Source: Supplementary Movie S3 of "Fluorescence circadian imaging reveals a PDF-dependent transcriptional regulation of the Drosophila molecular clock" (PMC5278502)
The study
The authors built fluorescent reporters of the Drosophila molecular clock and use live imaging of larval brains and cultured neurons to ask how the neuropeptide pigment-dispersing factor (PDF) relates to the clock.

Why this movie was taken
To observe clock neurons removed from their circuit. Neurons dissociated from third-instar larval brains were kept two days in constant darkness, then imaged by confocal microscopy from circadian time 18. Left panels: vehicle; right panels: PDF, added just before imaging (20 µM in the related figure; not stated for the movie). Top: 3×69-VNP (green), a short-lived, nucleus-targeted VENUS reporter of transcription driven by CLOCK/CYCLE through E-boxes of the period gene; magenta is the clock neuron marker, membrane-targeted mCD8::RFP driven by 1982clk-gal4. Bottom: the VNP signal alone on a rainbow scale, red being highest. One image every 3 h for 24 h, 9 frames; the hour is printed. No scale bar.

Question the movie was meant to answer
How does the reporter signal in isolated clock neurons behave over 24 h with PDF compared with vehicle?

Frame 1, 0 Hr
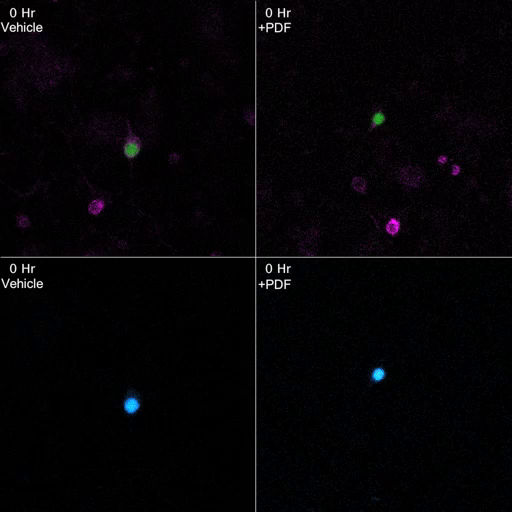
Each condition shows one reporting, dissociated larval clock neuron that carries a molecular oscillator but has lost its normal circuit partners. In this clock, CLOCK/CYCLE binds E-boxes and drives *period* and *timeless*; PER and TIM proteins accumulate, enter the nucleus and repress CLOCK/CYCLE until they are degraded. In the larval brain PDF comes from the ventral lateral neurons, precursors of the adult small LNvs (PMC5643464). From other work, its receptor is a Gs-coupled GPCR that raises cAMP and, through PKA, stabilises TIM (PMC3958333). The experiment asks whether PDF changes CLOCK/CYCLE-driven transcription when a neuron has little or no network input. Cultured LNvs can probably still release some PDF into the medium, so vehicle may not mean PDF-free. Because VNP is short-lived, its level should track recent transcription with some lag.

At circadian time 18, the reporter is already on in one neuron per condition. VNP fills a compact nucleus, with membrane RFP around it and extending into a short process, so both cells have kept or regrown some neurite. Both signals sit at a similar, lower-to-middle level of the intensity scale, so the two neurons start nearly matched, and PDF has had no time to act. Several RFP-positive bodies show no detectable VNP; they may be driver-expressing cells with inactive CLOCK/CYCLE, non-clock cells, or dying cells.

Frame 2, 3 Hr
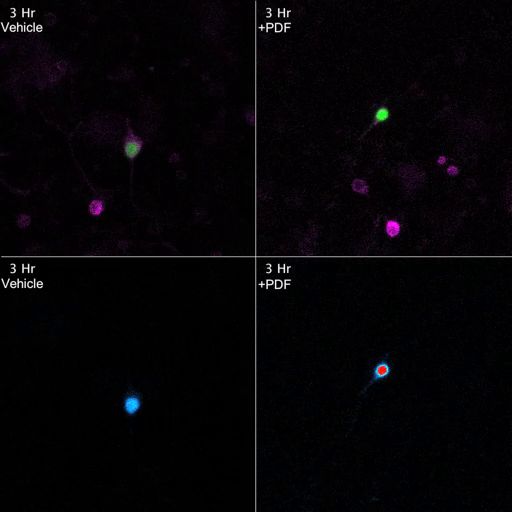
The PDF-treated neuron has sharply raised its reporter output within 3 h: its nuclear VNP has at least doubled, from the lower-middle of the scale to the top, while the vehicle neuron holds steady or dims by a few per cent. Three hours is enough for new transcription, translation and VENUS maturation, so PDF probably acts directly on this cell, with receptor-driven cAMP raising CLOCK/CYCLE activity. Relief of repression is a weaker guess, because PDF–PKA signalling is known to stabilise TIM (PMC3958333), which should favour repression. Slower VNP turnover, or a cAMP-responsive input to the reporter, could also contribute. In intact clocks, *period* transcription is normally falling at this hour, which makes a rise unlikely to be ordinary cycling.

Weak VNP now also appears in the treated cell's cytoplasm and process, perhaps newly made protein not yet imported into the nucleus. The neighbouring RFP-positive cells remain VNP-negative, so the response is not general. Neurites show more clearly in both cultures, through growth, added membrane RFP or a focus shift; focus alone would not easily explain so large a VNP rise.

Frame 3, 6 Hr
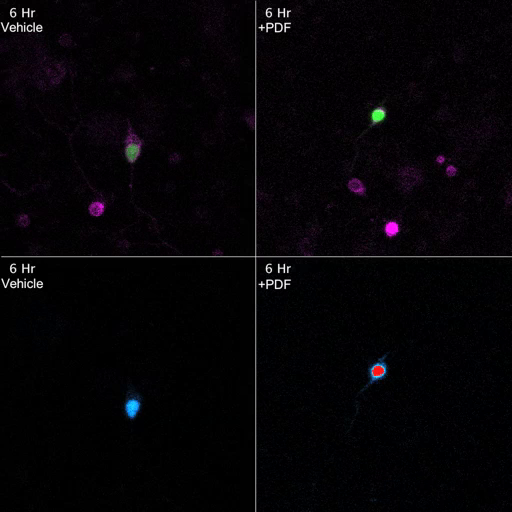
The PDF-treated neuron is still climbing, not merely holding a pulse. Its nuclear core has been at the top of the scale since 3 h, so that part can show no more, but the saturated area has grown by more than half, and VNP in the soma and neurite, well below saturation, has also risen. Because VNP is short-lived, this probably needs continued synthesis, which fits sustained receptor–cAMP signalling to CLOCK/CYCLE, though slower VNP breakdown remains possible.

VNP can now be followed farther along the neurite. Incomplete nuclear import or retention would let reporter spread this way; growth or a focus shift may help.

The vehicle neuron stays near its 3 h level. At about circadian time 24, *period* transcription in intact clocks is near its low point, so the lack of a clear fall hints at weak cycling in this isolated cell, but 6 h is too short to judge.

RFP-positive neighbours remain VNP-negative even with PDF, and they are diverging. The one nearest the treated cell's neurite is gaining membrane RFP. Another has lost its ring-like RFP outline to become a solid bright body, and the thin process beside it has broken up, suggesting degeneration.

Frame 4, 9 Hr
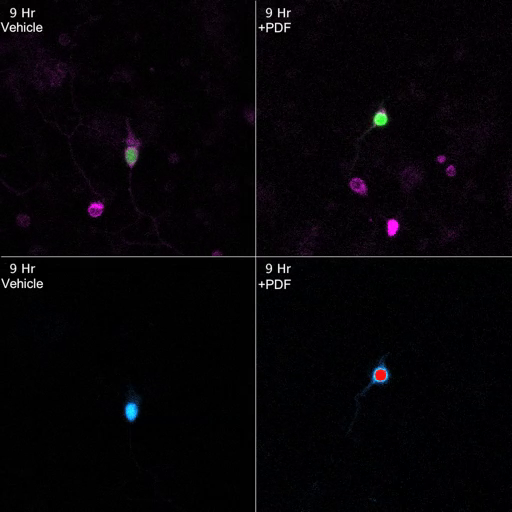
The PDF-treated neuron keeps reporter output at the top of the scale 9 h after peptide addition and is still adding VNP: the saturated nuclear area is slightly larger and the soma signal stronger. The culture is now near circadian time 3, when *period* transcription is at its trough in intact clocks because PER represses CLOCK/CYCLE. Strong output here suggests that PDF drive outweighs whatever repression remains. That repression may already be weak, since in other dissociated larval clock neurons PER and TIM lie mainly in the cytoplasm (PMC5643464). Stabilised VNP would look similar.

The vehicle neuron stays far lower but is about a tenth brighter than at 6 h, and for the first time above its starting level. Its branched neurite is easier to follow, and very faint VNP-channel signal appears along it too. Bleed-through of RFP is unlikely, because neighbours with far stronger RFP show no VNP; incomplete nuclear retention fits both cells, with more reporter leaking where more is made.

The intensely RFP-positive, solid neighbour in PDF has changed from round to elongated but remains VNP-negative; its earlier loss of outline and process makes deterioration more likely than healthy remodelling.

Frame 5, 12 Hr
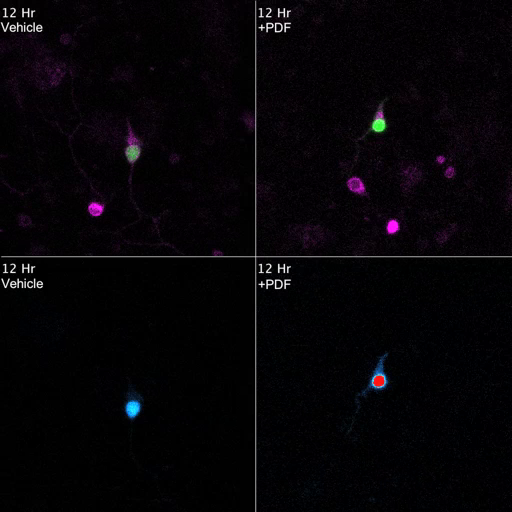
The PDF-treated neuron keeps its CLOCK/CYCLE reporter at the top of the scale for the fourth successive time point. The nuclear core is too saturated to show more, but VNP in the soma behind it jumps to clearly above its 9 h level. Part of that jump may be geometry: the nucleus has shifted toward the long neurite while neighbours stayed put, exposing an RFP-rich, tapered process that carries VNP. Cytoskeletal tension within the soma could move it. The culture is now near circadian time 6. In intact clocks *per* and *tim* transcripts are only leaving their trough at this phase (PMC5096704), so high output remains out of step with a normal cycle.

The vehicle neuron has shown no trough across these 12 h; its nuclear VNP is modest and about a tenth brighter than at the start. A slow climb rather than a cycle would match other dissociated larval clock neurons, most of which raise this reporter steadily without oscillating (PMC5643464).

The solid RFP-positive neighbour has rounded up again and is smaller than at 3 h, which fits a shrinking, probably degenerating cell. The neighbour near the neurite keeps gaining membrane RFP without VNP.

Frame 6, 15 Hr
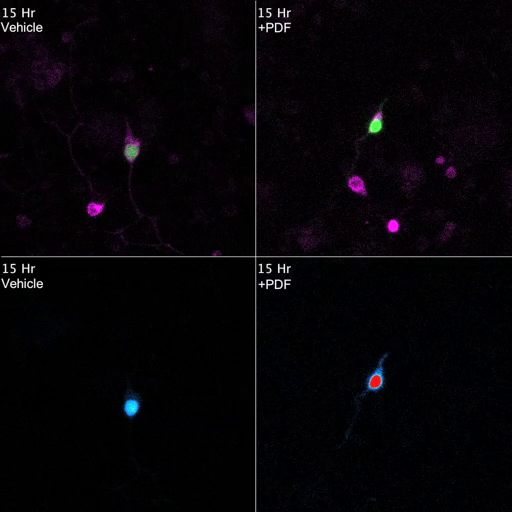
The PDF-treated neuron still holds its CLOCK/CYCLE reporter at the top of the scale 15 h after peptide addition, and VNP in its soma stays well above the 9 h level. The vehicle neuron remains far lower, scarcely brighter than at 12 h. The culture is now near circadian time 9, when falling PER normally lets *period* transcription climb in intact clocks. The vehicle neuron's small rise began by 9 h, during the normal trough, so it does not look like the start of a clock-timed upswing. The gap between the cells therefore persists across phases that would normally repress and then release CLOCK/CYCLE.

The treated neuron's VNP-filled nucleus has gone from round to oval, roughly in line with its two opposite processes; cytoskeletal pull could stretch it, though rotation of an ovoid nucleus would look the same.

The treated neuron's long neurite now shows VNP about one nuclear width farther out, reaching alongside the RFP-positive neighbour. Growth or filling of a thin tip could explain this. In vehicle, a neurite branch shows a short twig pointing toward an RFP-positive cell. Both neurons thus look healthy enough to maintain processes. RFP-positive neighbours are still VNP-negative.

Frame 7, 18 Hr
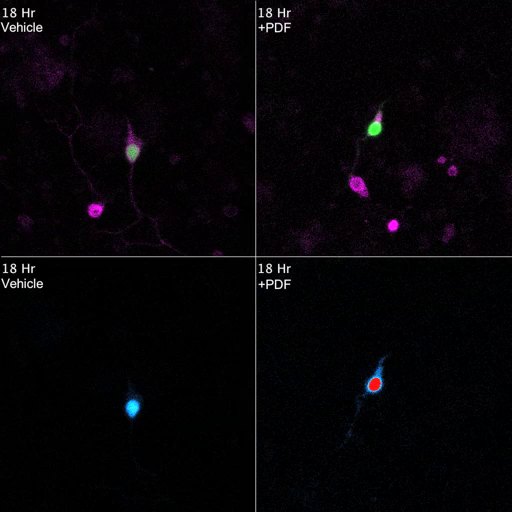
The PDF-treated neuron sustains its CLOCK/CYCLE reporter output 18 h after peptide addition: its nuclear VNP is still at the top of the scale over a slightly larger area, and the tip of its neurite is brighter. The culture is now near circadian time 12, when *period* transcription in intact clocks is high and nearing its peak. The vehicle neuron has brightened a little again, to about a sixth above its start. The steps since 6 h have all been upward, so this is a slow drift rather than fluctuation, but it began in the normal trough phase and is too gentle for a strong clock-timed upswing. Better focus or a fuller cell could add to it, since its RFP has risen too.

The treated neuron's oval nucleus has edged slightly toward the long neurite, leaving RFP-rich soma behind it. The vehicle nucleus also lies at the neurite side of its soma, so this polarity is probably ordinary neuronal architecture, not a PDF effect.

The vehicle neuron's twig has lengthened into a branch reaching beneath its RFP-positive neighbour, so this isolated neuron is growing. The treated cell's neurite runs alongside another neighbour, but both neighbours remain VNP-negative.

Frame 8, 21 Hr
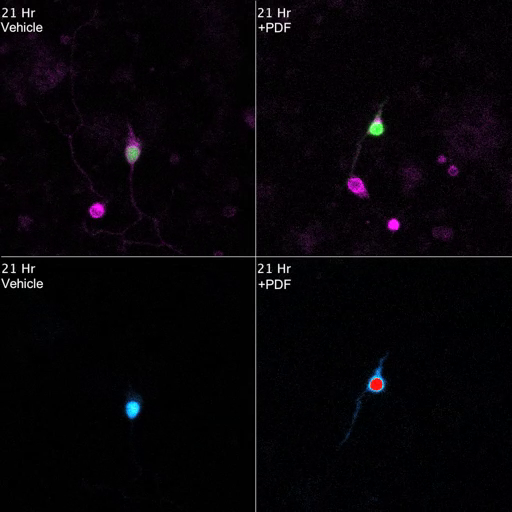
The PDF-treated neuron keeps its CLOCK/CYCLE reporter at the top of the scale at 21 h, and VNP in the middle of its long neurite has roughly doubled since 18 h. The neurite also runs straighter, so better focus may contribute, but its tip has not advanced. The vehicle neuron gains only about 1% in brightness, continuing its slow upward drift. At about circadian time 15, *period* transcription in intact clocks is near its peak, so an isolated cell with a strong rhythm should be bright, or soon to be if VNP lags. The vehicle cell's gentle rise through trough and peak phases alike points to continuous, low-amplitude output, though its phase may have drifted after two days in darkness.

The treated neuron's nucleus is rounder again, and the RFP-rich soma behind it has shortened. Its oval shape was therefore reversible, probably reflecting changing cytoskeletal tension or cell rotation rather than lasting deformation.

The vehicle neuron's branch has thickened and now curls up the far side of its RFP-positive neighbour. Such growth toward another cell could begin to rebuild contact, though contact itself is not resolved. RFP-positive neighbours remain VNP-negative.

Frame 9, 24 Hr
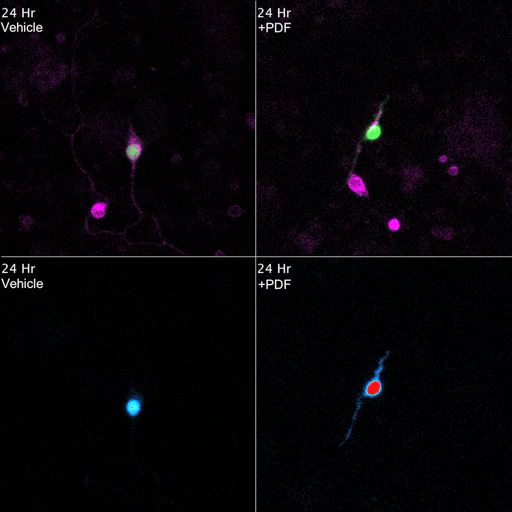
The PDF-treated neuron has gone round a full circadian day with its reporter at the top of the scale, and output is still increasing. VNP in its distal neurite and in the process behind its nucleus has nearly doubled since 21 h, the brightest yet, and the saturated nuclear area is about two and a half times that at 3 h. The culture is back at circadian time 18, the phase at which this cell began at a lower-to-middle level, so time of day cannot explain the difference. A simple phase shift is also unlikely, because a strongly cycling cell should have passed through a trough. Lasting receptor–cAMP drive on CLOCK/CYCLE would fit, as would slow VNP clearance.

The vehicle neuron ends about a fifth brighter than it started, after a slow climb without peak or trough. That matches the steady rise reported in most other dissociated larval clock neurons, attributed there to weak PER repression and PDF in the medium (PMC5643464). One cell per condition cannot show how general the PDF effect is.

The treated nucleus is oval again and has moved slightly farther toward the long neurite. The vehicle neuron's looping branch reaches its neighbour's edge. RFP-positive neighbours never gained VNP.

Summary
Larval clock neurons carry a feedback loop in which CLOCK/CYCLE drives *period* and *timeless*, and PER and TIM later repress CLOCK/CYCLE. PDF, a network peptide, is known from other work to act through a Gs-coupled receptor and cAMP. Here VNP reports *period* E-box output in one dissociated neuron per condition. At 0 h (circadian time 18) both neurons sat at similar, lower-to-middle levels. By 3 h the PDF-treated neuron had at least doubled its nuclear VNP, to the top of the scale. It stayed there to 24 h, but this was no true plateau: the saturated area grew about 2.5-fold, and unsaturated VNP in the soma and neurite kept rising, most of all after 18 h. The vehicle neuron dipped by a few per cent, then climbed slowly from 6 h to end about a fifth brighter, without a peak or trough. PDF probably boosted CLOCK/CYCLE activity. Relief of repression is less likely, since PDF–PKA signalling stabilises TIM (PMC3958333) and PER is already mainly cytoplasmic in such cultures (PMC5643464). Slower VNP breakdown would look similar.

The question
With PDF, the isolated neuron's reporter jumped within 3 h and went on rising for 24 h; with vehicle, it stayed low and drifted slowly upward, without a rhythm. The matched start, the 3 h jump and the later rise outside the nucleus show this, and the 24 h frame excludes time of day, since both cells are back at circadian time 18. The slow vehicle climb resembles most dissociated larval clock neurons in a later study, where PDF in the medium was thought to contribute (PMC5643464), so vehicle may not be PDF-free. The movie answers clearly for these two cells but only partly for clock neurons in general. There is one reporting cell per condition, the nuclear scale saturates with PDF, and one day at 3 h intervals cannot exclude a shallow rhythm. It also cannot separate transcription from reporter stability.

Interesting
First, RFP-positive neighbours stayed VNP-negative even in PDF, and poor health cannot explain all of them. One, beside the treated cell's neurite, gained about sixfold in membrane RFP over the day, so it was probably alive and expressing the driver. Another became solid by 6 h, its nearby process broke up and it then shrank, so it was probably dying. The healthy one may lack an active clock or the PDF receptor, or the driver may label non-clock cells. Staining for PER and CLOCK plus a cAMP sensor would tell.

Second, isolated neurons rebuilt processes toward neighbours. A vehicle branch was a short twig at 15 h, ran beneath an RFP-positive cell by 18 h, curled along it by 21 h and reached its edge by 24 h. The treated neurite lay alongside a neighbour from 15 h. Such contacts could restore local signalling, so "isolated" may not hold for long. I am fairly sure of the branch growth, unsure of contact; z-stacks and synaptic markers would test it.

Third, VNP outside the treated nucleus was a more useful readout than the saturated nucleus. It probably reflects incomplete import or retention as more reporter is made, and not RFP bleed-through, because strongly RFP-positive neighbours show none. Some of the late neurite gain may come from better focus. Imaging at lower gain, with a destabilised and a stable reporter in the same cell, would separate synthesis from breakdown.

